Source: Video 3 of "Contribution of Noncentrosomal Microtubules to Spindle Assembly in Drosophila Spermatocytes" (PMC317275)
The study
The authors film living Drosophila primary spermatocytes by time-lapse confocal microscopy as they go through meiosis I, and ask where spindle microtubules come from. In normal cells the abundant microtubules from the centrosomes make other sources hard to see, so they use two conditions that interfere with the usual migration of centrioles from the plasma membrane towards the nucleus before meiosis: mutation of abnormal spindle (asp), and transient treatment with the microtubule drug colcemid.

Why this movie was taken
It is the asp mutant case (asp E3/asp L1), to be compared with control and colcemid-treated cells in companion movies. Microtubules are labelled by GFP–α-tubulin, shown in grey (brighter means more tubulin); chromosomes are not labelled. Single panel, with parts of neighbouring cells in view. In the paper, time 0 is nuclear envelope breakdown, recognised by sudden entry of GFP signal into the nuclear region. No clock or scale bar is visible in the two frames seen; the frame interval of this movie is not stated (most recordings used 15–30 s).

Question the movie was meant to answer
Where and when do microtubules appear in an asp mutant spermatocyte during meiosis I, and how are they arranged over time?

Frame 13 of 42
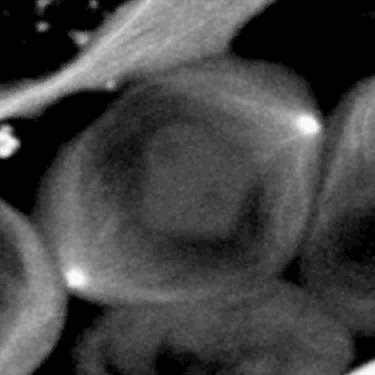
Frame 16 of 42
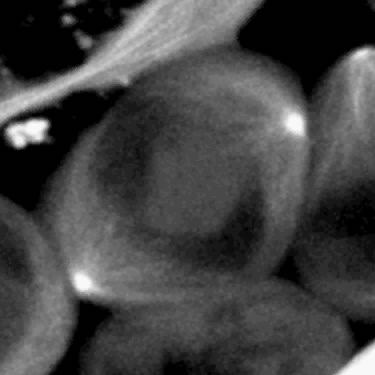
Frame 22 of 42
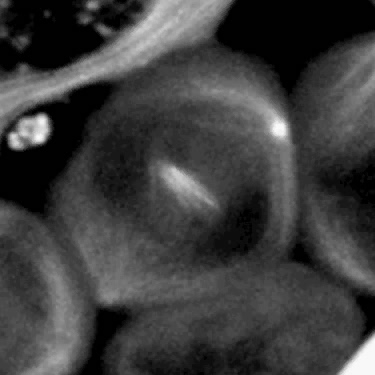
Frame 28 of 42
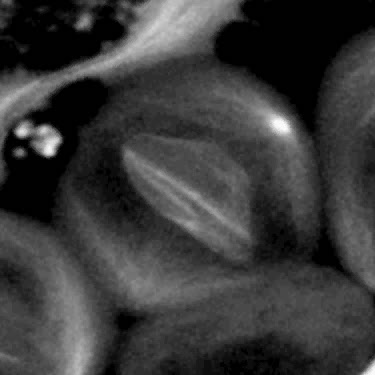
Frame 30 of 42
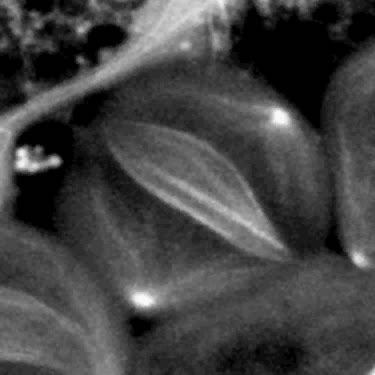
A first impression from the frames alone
The acentrosomal array starts at one visible site and passes from a one-sided fan to a two-ended form. Seen: a single small tubulin focus appears at frame 17. At frames 18-20 it is a narrow fan with its apex toward the rim, and by frames 26-28 bundles still converge on that side. No second independent focus is resolved. Established: a male primary spermatocyte has several bivalents and a large nuclear periphery, so nucleation by chromosomes or membranes could begin at many places. Inference: one local nucleator may start first and recruit the rest through microtubule-dependent amplification, with the second end focusing later. A detached centriole is an alternative, but no persistent bright point stays at the apex.

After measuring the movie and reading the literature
Spindle without centrosomes starts from one spot
In one mutant fly sperm-precursor cell the centrosome-free spindle starts as a single visible tubulin spot inside the old nuclear boundary and briefly spreads as a V before becoming two-ended; the source paper already reports the spot and the two-ended outcome, and two drug-treated cells started from more than one place instead.

What cannot be tested comes first. The movie shows tubulin alone, so where the microtubules nucleate, which way they point and whether they amplify are inferred. Sites in unseen planes cannot be ruled out.

The question is how a spindle starts when centrosomes stay at the cell surface. In this asp spermatocyte free tubulin fills the nuclear region over about seven frames, and nothing rises above noise until frame 17. Then one small focus appears, z 10.8 against earlier maxima of 2.5-4.5, with no second peak above noise and no fibre along the straight paths to either aster. That part is sound, in 1 of 1 asp cell filmed from onset.

The fan is weaker. In frames 18-21 the upper-left end is narrower at the low and middle thresholds, but the difference shrinks or vanishes at the high one, so it rests on dim splayed fibres. Frames 22-24 are nearly symmetric. In 26-28 bundles meet at the upper left by eye, but the width measure reverses or vanishes at the high threshold. The splayed end leads early, about 35-38 px against 12-13 px by frame 20, and by frame 26 both ends have moved similarly; at the high threshold the lead is small. The focus lies some way inside the rim.

The two colcemid cells did not start from one site, 0 of 2. Video 4 has separate early streaks. Video 8 has one at the nuclear edge, apart from the chromosome signal, then another; this is by eye, since the detector did not separate them from noise. Video 6 starts too late.

The best reading is local centrosome-independent nucleation, then bundling and sorting into two ends. A centriole is unlikely: both centrosomes are followed at the membrane, as in Fig 1, and no bright apex lasts. That one nucleator recruits the rest is unsupported.

The source paper reports the focus, the bundles and the bipolar array and shows them in Fig 2. Its reconstructions of other cells place foci near the envelope in ten of ten, clustered or dispersed, and it says they are not stable organising centres. The passages read do not describe the brief V. Savoian and Glover (2014) described V-shaped, vertex-led half-spindles in these cells, with EB1 polarity for kinetochore-derived ones.

What is left is a possible order, one pole and then the other, in one cell and against two drug-treated cells. EB1 with kinetochore and membrane markers in full z-stacks would decide it.

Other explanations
Probabilities overlap; these are not exclusive.
1. More than one true origin, others out of plane or below resolution: about 50%. For: paper says foci are clustered or dispersed, Fig 4B, 2 of 2 colcemid cells. Against: no second peak above noise in frame 17. Needs full z-stacks; not runnable.
2. Kinetochore or bivalent origin giving the V: about 20%. For: V-shaped kinetochore half-spindles in PMC4042853, foci beside 80% of Aurora B signals. Against: the paper's early foci do not overlap chromosomes, and Video 8's first streak is away from them. Needs a kinetochore marker; not runnable.
3. The V is partly a tilted bundle leaving the focal plane: about 30%. For: threshold dependence, symmetry in 22-24, four to eight z sections in most recordings. Against: diverging bundles resolved in frame 20.
4. Detached centriole at the apex: about 3%. For: apex shape. Against: both centrosomes are followed at the membrane, Fig 1 places both centriole pairs there in asp, no lasting bright apex, gamma-Tub23C not detected at these sites.
5. Astral fibres entering: about 2%. Against: paths from focus to both centrosomes drop to background or below (straight paths, one plane).
6. Noise: under 1%.

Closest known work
Nearest: PMC317275 (source, opened): reports the focus, the bundles and the bipolar outcome for this movie. Left over: only the brief V and the early lead of one end, in one cell.
PMC4042853 (opened, Savoian and Glover 2014): Drosophila spermatocytes; nuclear foci at membranes, nucleoplasm and kinetochores; kinetochore ones become V-shaped half-spindles led by their vertices with EB1-defined polarity, and non-kinetochore microtubules make similar movements and can fuse. Differs: colcemid regrowth and asl mutants, many sites, bi- or multipolar outcomes, no asp. It makes the V a known form.
PMC314476 (opened): synopsis of the source; adds no V.
PMC7328010 (abstract only): C. elegans oocyte peripheral microtubule cage and pole coalescence; a different route.

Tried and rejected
Noise origin of the focus (rejected). A continuous fan through frames 18-28 (rejected). Quantified convergence in 26-28 (not upheld: reverses or vanishes at the high threshold). Persistent bright apex, hence centriole (rejected). Direct link to an aster (rejected along straight paths). First segmentation returned nothing for frames 22-28 because its noise estimate included the bundle; replaced. Hand-adjusted end points for frames 23, 24 and 26 replaced by a fixed rule. The left-hand neighbour in the main movie as a second asp case: partly in view and its onset falls across the 28-29 jump, not usable. The peak detector in Video 8 gave 4.3 at the edge streak in frame 11 against 4.6 and 5.9 at the nuclear edge before it, so that reading is by eye. A search for half-spindle papers on gamma-tubulin complex mutants in spermatocytes gave no open copy of the one cited.

